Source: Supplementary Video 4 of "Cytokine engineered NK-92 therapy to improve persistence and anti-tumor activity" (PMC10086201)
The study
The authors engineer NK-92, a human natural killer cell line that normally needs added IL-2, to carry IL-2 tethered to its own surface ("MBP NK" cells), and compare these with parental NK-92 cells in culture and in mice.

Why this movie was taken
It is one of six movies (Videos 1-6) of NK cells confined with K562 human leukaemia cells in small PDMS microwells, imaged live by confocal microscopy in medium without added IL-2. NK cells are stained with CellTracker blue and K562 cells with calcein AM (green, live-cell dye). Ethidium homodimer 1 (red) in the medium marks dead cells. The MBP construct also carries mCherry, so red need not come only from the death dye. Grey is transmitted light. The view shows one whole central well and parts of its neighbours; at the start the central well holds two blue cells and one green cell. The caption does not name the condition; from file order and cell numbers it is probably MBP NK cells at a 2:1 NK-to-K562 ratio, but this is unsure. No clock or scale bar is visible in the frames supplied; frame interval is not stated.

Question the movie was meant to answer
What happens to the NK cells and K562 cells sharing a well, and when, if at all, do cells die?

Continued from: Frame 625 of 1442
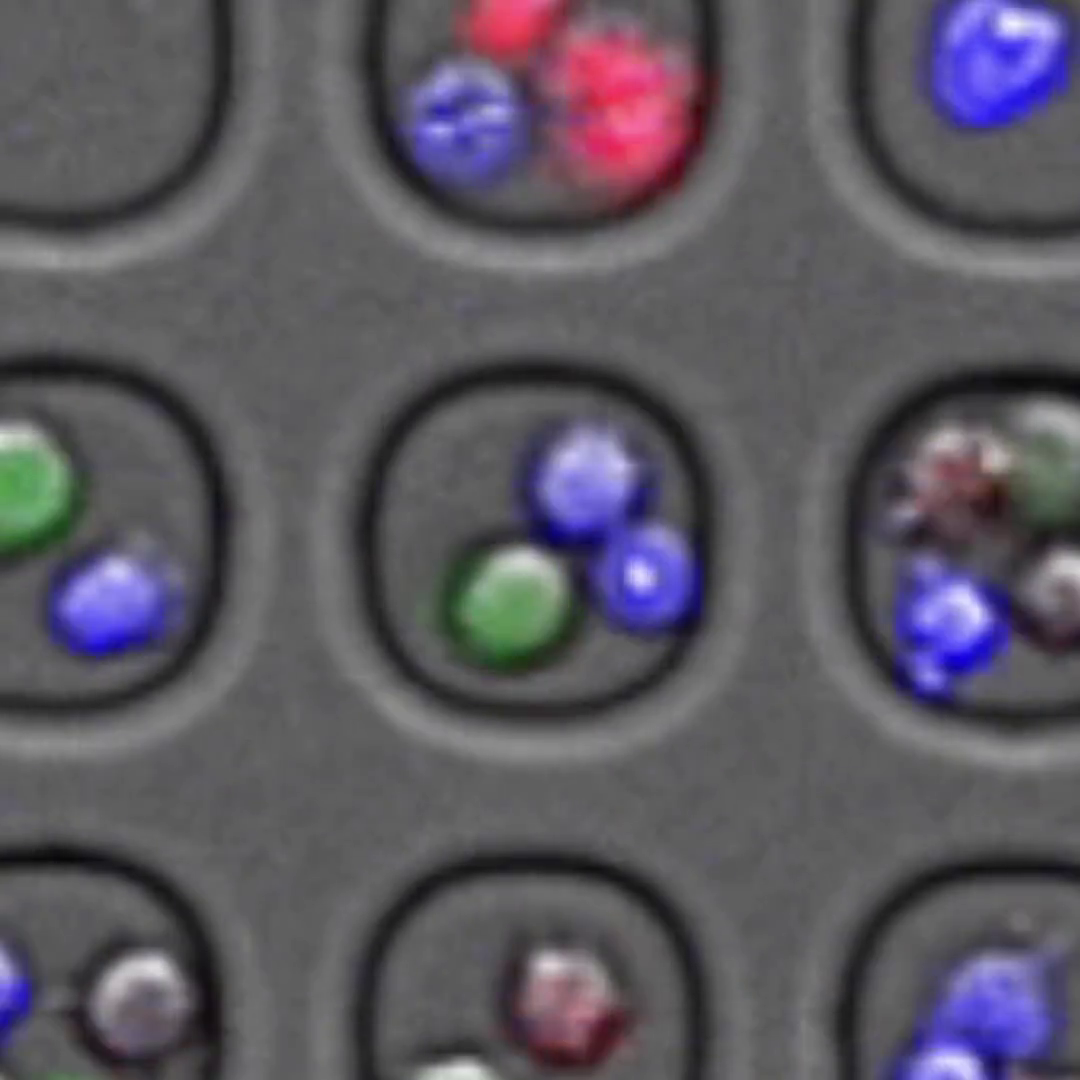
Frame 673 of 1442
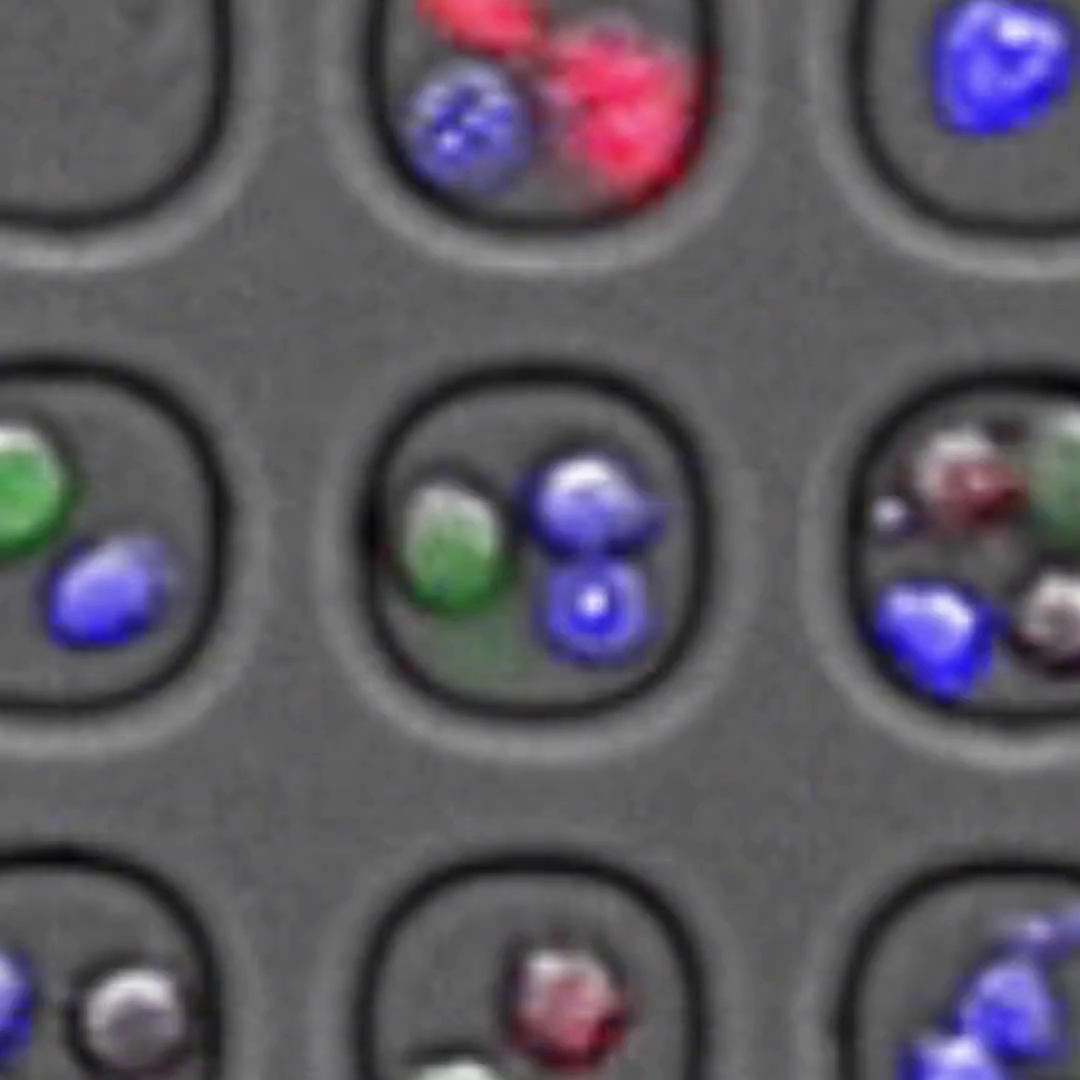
The central K562 cell now shows its first convincing sign of injury: it has put out a large, faint calcein-filled bulge while its body has become slightly narrower. The bulge appeared early in the interval and then persisted. It is smooth, with almost no transmitted-light texture, so it is probably an organelle-poor bleb where membrane has lifted off the actin cortex and filled with dilute cytosol. Freely leaked dye would disperse rather than stay beside the cell. The body keeps nearly all its calcein and shows no ethidium, which suggests the membrane still holds.

The NK pair lay against or very near the target when the bleb was first visible, and the target then sat farther away. A brief new hit, delayed damage from the earlier contacts or spontaneous death could all explain this, so survival of those contacts does not prove they were harmless. In other microwell work about half of the slowly dying NK targets blebbed (PMC2980494). The target in the well below and one beside the central well also carried such bulges before rupturing.

The larger NK cell has a small new protrusion, and the NK cell in the adjacent well has drawn in its knob, so both still remodel actively.

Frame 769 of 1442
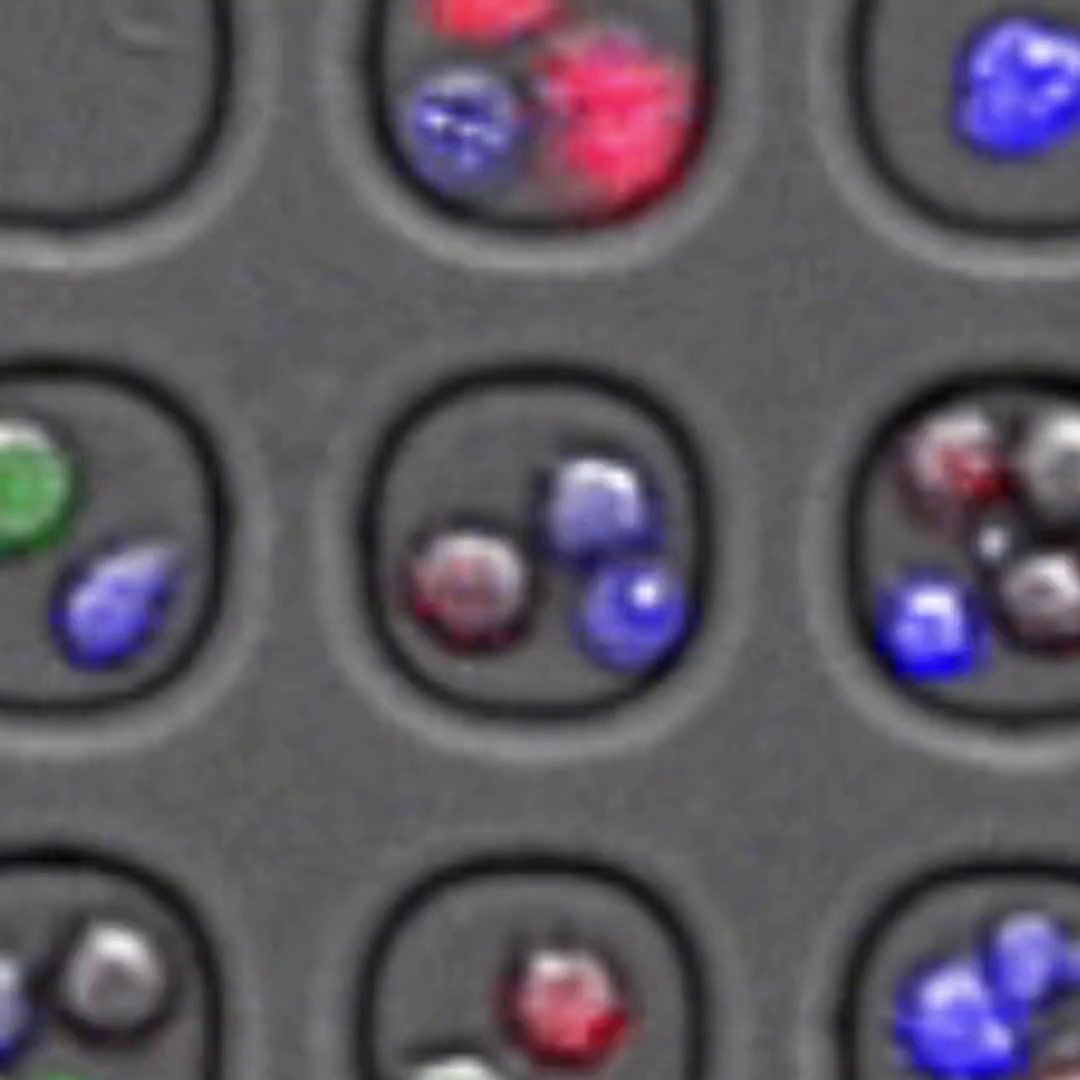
The central K562 cell has now died: its membrane has failed, completing the sequence that began with the bleb. Body and bleb lost calcein together in one abrupt step at the start of the interval, as expected if they shared one membrane-bound compartment. A faint red tint was present as soon as the dye had gone and deepened slowly afterwards, consistent with ethidium reaching nucleic acid in the round, granular remnant. Calcein persists in the K562 cell of the well on the other side, so imaging loss is unlikely.

No NK cell visibly gripped the target as it ruptured. Delayed death from the earlier contacts, or from the pair's close approach around the first blebbing, is plausible: killing through Fas ligand can be slow and build up over several transient contacts (PMC5216932). Spontaneous death remains possible.

Both central NK cells lack clear red signal. The larger one still reshapes, but its CellTracker has dimmed by about a quarter while its partner's has barely changed. In the adjacent well, the dim K562 cell also loses its calcein remnant, suggesting lysis, though clear ethidium is absent. The NK cell there remodels through lobed shapes before compacting, so it outlasts its neighbours.

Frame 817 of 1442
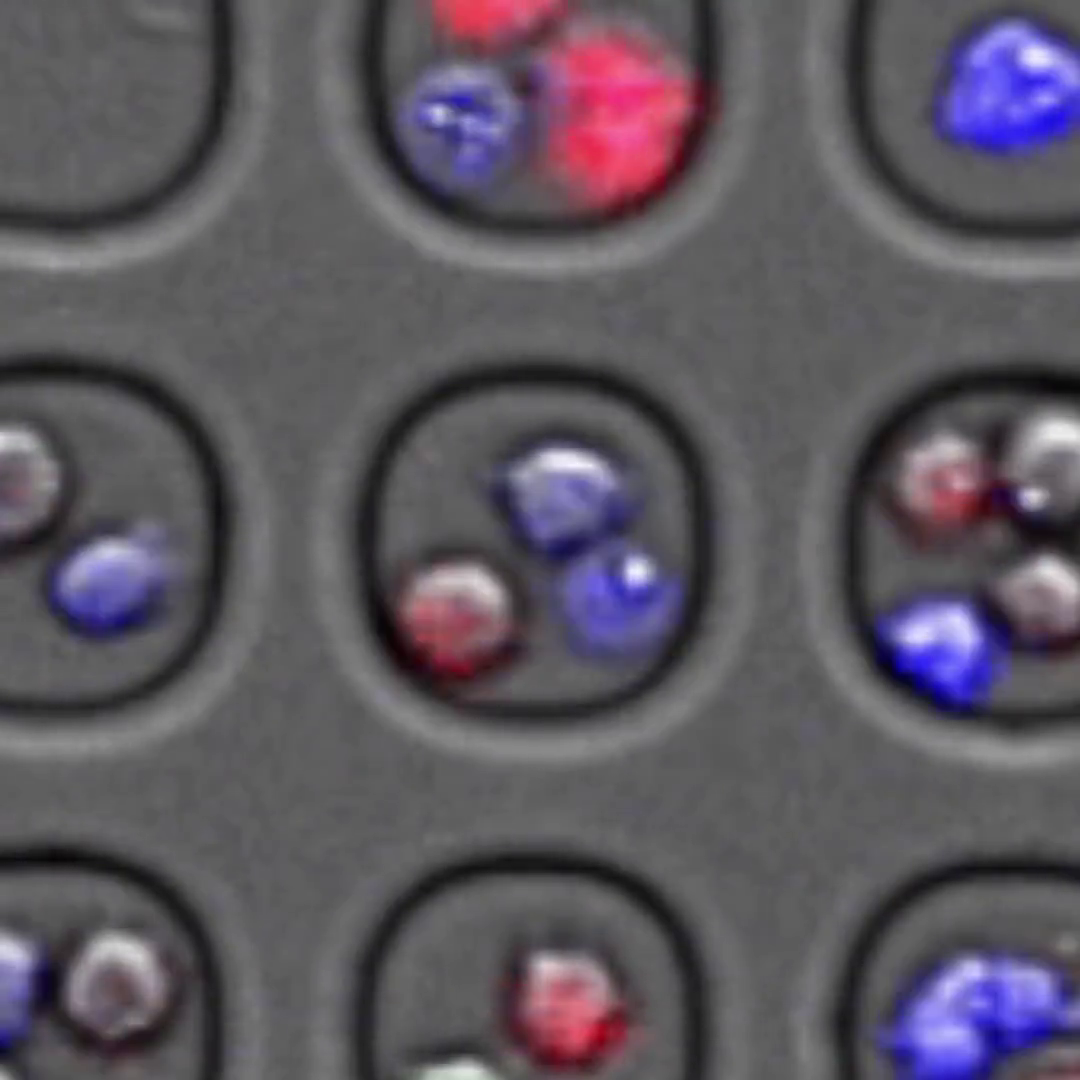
The K562 cell in the well beside the central one, whose persisting calcein I used as a control, has now probably lost membrane integrity too. It lost its calcein in one abrupt step, leaving a round, granular body with no clear ethidium so far, so death is likely but not confirmed. The NK cell there stays a short gap away, drawing its pointed end into a rounder shape. I see no gripping contact or preceding bleb, but part of the well is out of view. A delayed lytic hit is possible, as is spontaneous or light-induced death, since nearly every visible target has now dimmed.

The dead central K562 cell reddens further and shifts toward the wall, strengthening the case for ethidium binding nucleic acid through a failed membrane. The larger NK cell beside it sends out short protrusions and widens. The smaller NK cell is changing too: its CellTracker is fading and a paler, smooth margin now bulges from its lower side, which may be an early bleb or swelling. In other wells, NK cells spread and regroup without gaining clear red signal, so motile NK cells continue to outlast the targets.

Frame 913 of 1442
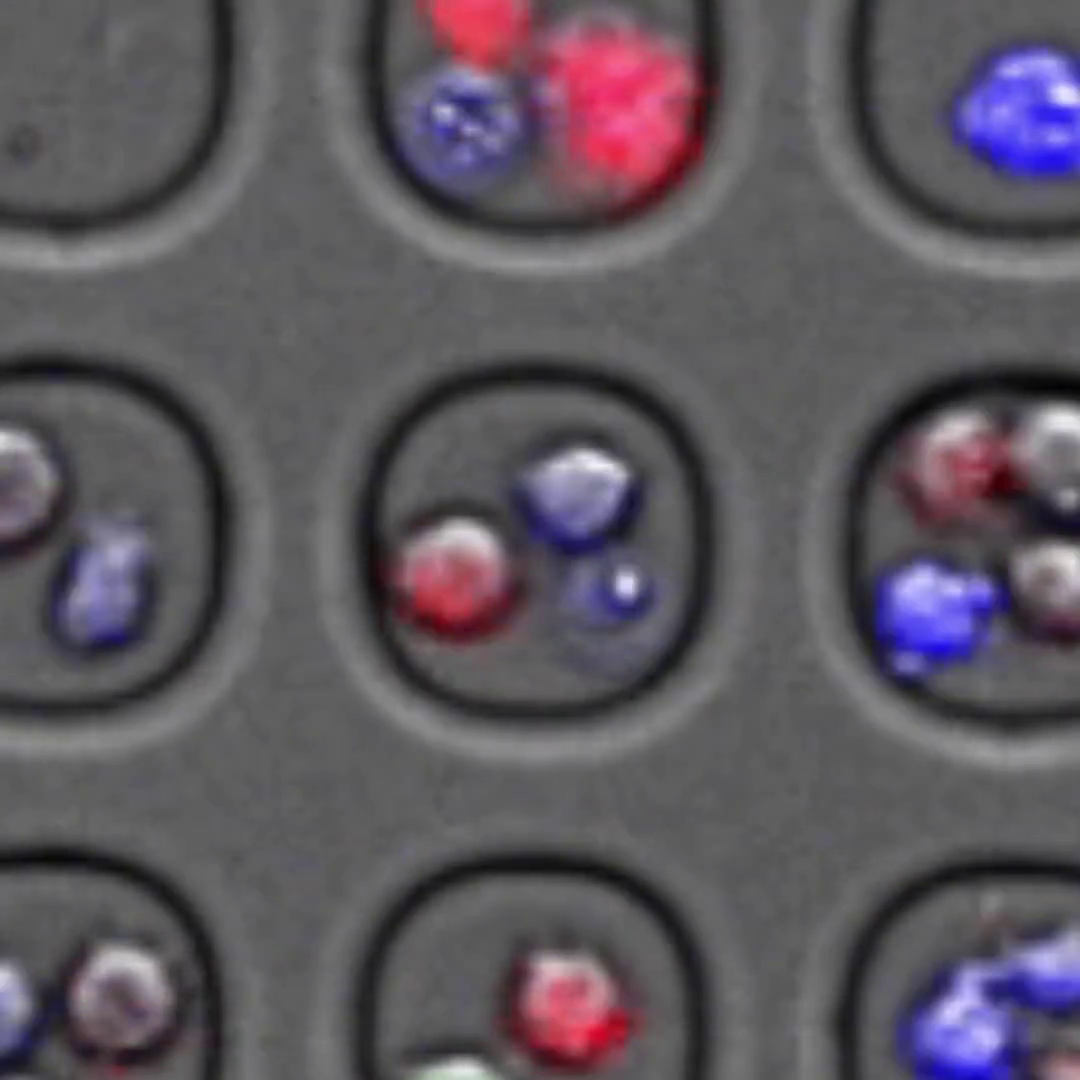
The smaller NK cell in the central well is failing, so NK survival in these wells is not uniform. Its mean CellTracker signal has fallen by about half over this interval, and the labelled part has shrunk to a small, dim area while a pale, smooth envelope remains around it. This resembles the organelle-poor blebs that preceded rupture of K562 targets. CellTracker binds to cell proteins, so its fading probably reflects dilution into the swelling or protein leakage. A bright spot stays as sharp as it has been since before the fading, so loss of focus is an unlikely cause; the spot itself is refractile in transmitted light and is not a store of dye. Without visible ethidium, membrane failure is unproven. Lost IL-2 support, stress after the earlier contacts or light damage are all possible.

The larger NK cell stays beside it, compact with short points, and does not visibly grip it. The NK cell on one side elongates into a paler, uneven shape, while the one on the other side leaves the wall and forms small knobs, one toward a dead target. These could be motile protrusions or early blebs. The central K562 remnant reddens further, as more ethidium probably binds its nucleic acid.

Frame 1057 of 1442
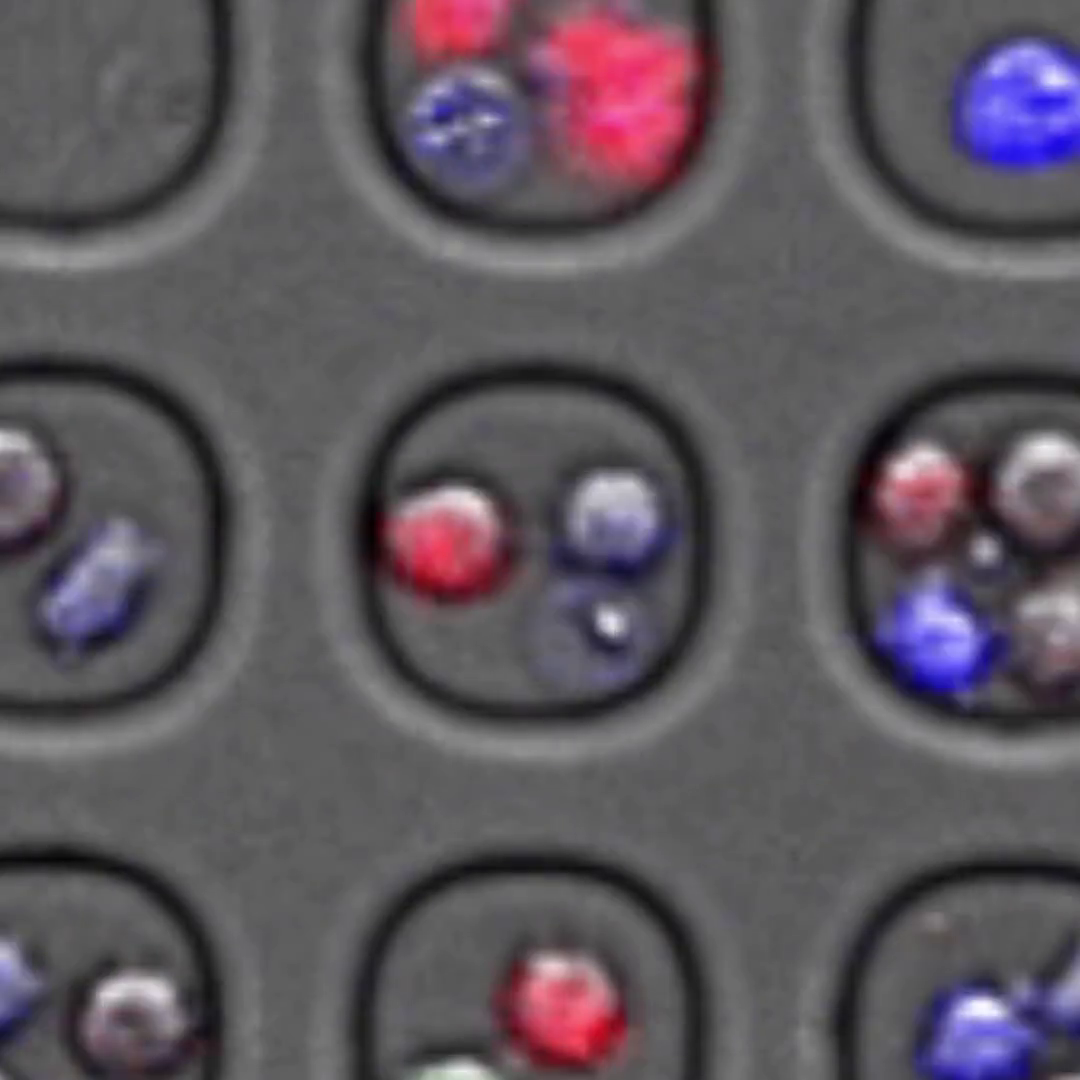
The smaller NK cell in the central well has deteriorated further without recovering. Its CellTracker has fallen to little above background, leaving a pale, rounded envelope around a small bright spot. The spot is refractile rather than dye-rich, and has kept its brightness while the label around it vanished, so it is probably condensed or granular contents within or beside dilute cytosol. The persistence of this state fits a dying cell better than a motile protrusion, and a brief focus change is unlikely. Visible ethidium is still absent, so membrane failure remains unproven.

Its partner has drawn in its points and rounded up without clear red signal. It too has lost CellTracker, to less than half of its level before the central target died, so it is quieter and dimmer but not evidently dying.

The NK cell among the dead targets remains vigorous: its knobs retract, and forks and points form and vanish in turn. This reversibility favours actin-driven motility over the early blebs I considered. The remnants there shift apart late, exposing a small loose particle; the NK cell may have pushed them. The elongated NK cell in the opposite well also keeps reshaping. NK fate therefore differs between cells, even after most visible targets have died.

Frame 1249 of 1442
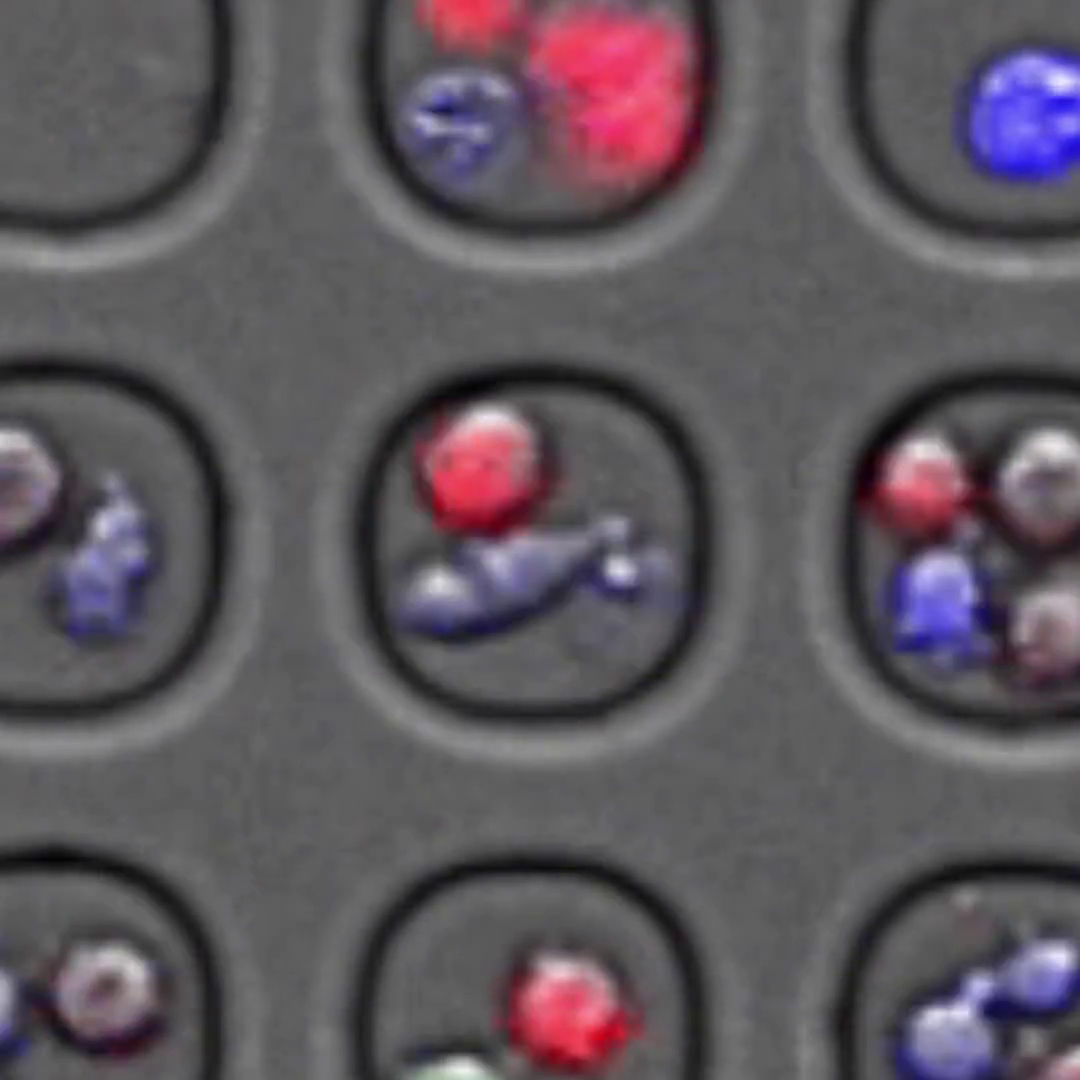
The larger NK cell in the central well has resumed crawling, so its rounding at the last note was a pause rather than decline. It first widened and put out short lobes. Late in the interval it stretched quickly across the well, with a broad lobed body reaching the far side and a thin tail back by its failing partner. Actin-driven protrusion and myosin contraction probably power this. It has kept CellTracker without clear red signal, showing that it can still polarise long after its target died. Its flank passes against or very near the dead K562 cell, but this adds no evidence about the killing.

The smaller NK cell remains a tiny bright body in a pale envelope, with no sign of recovery or ethidium. It shifted to the opposite side as its partner swept past, so it was probably pushed or dragged.

In adjacent wells, NK cells continue to stretch and form knobs among dead targets. Some there may also be weakening, but the reversible shape changes favour motility.

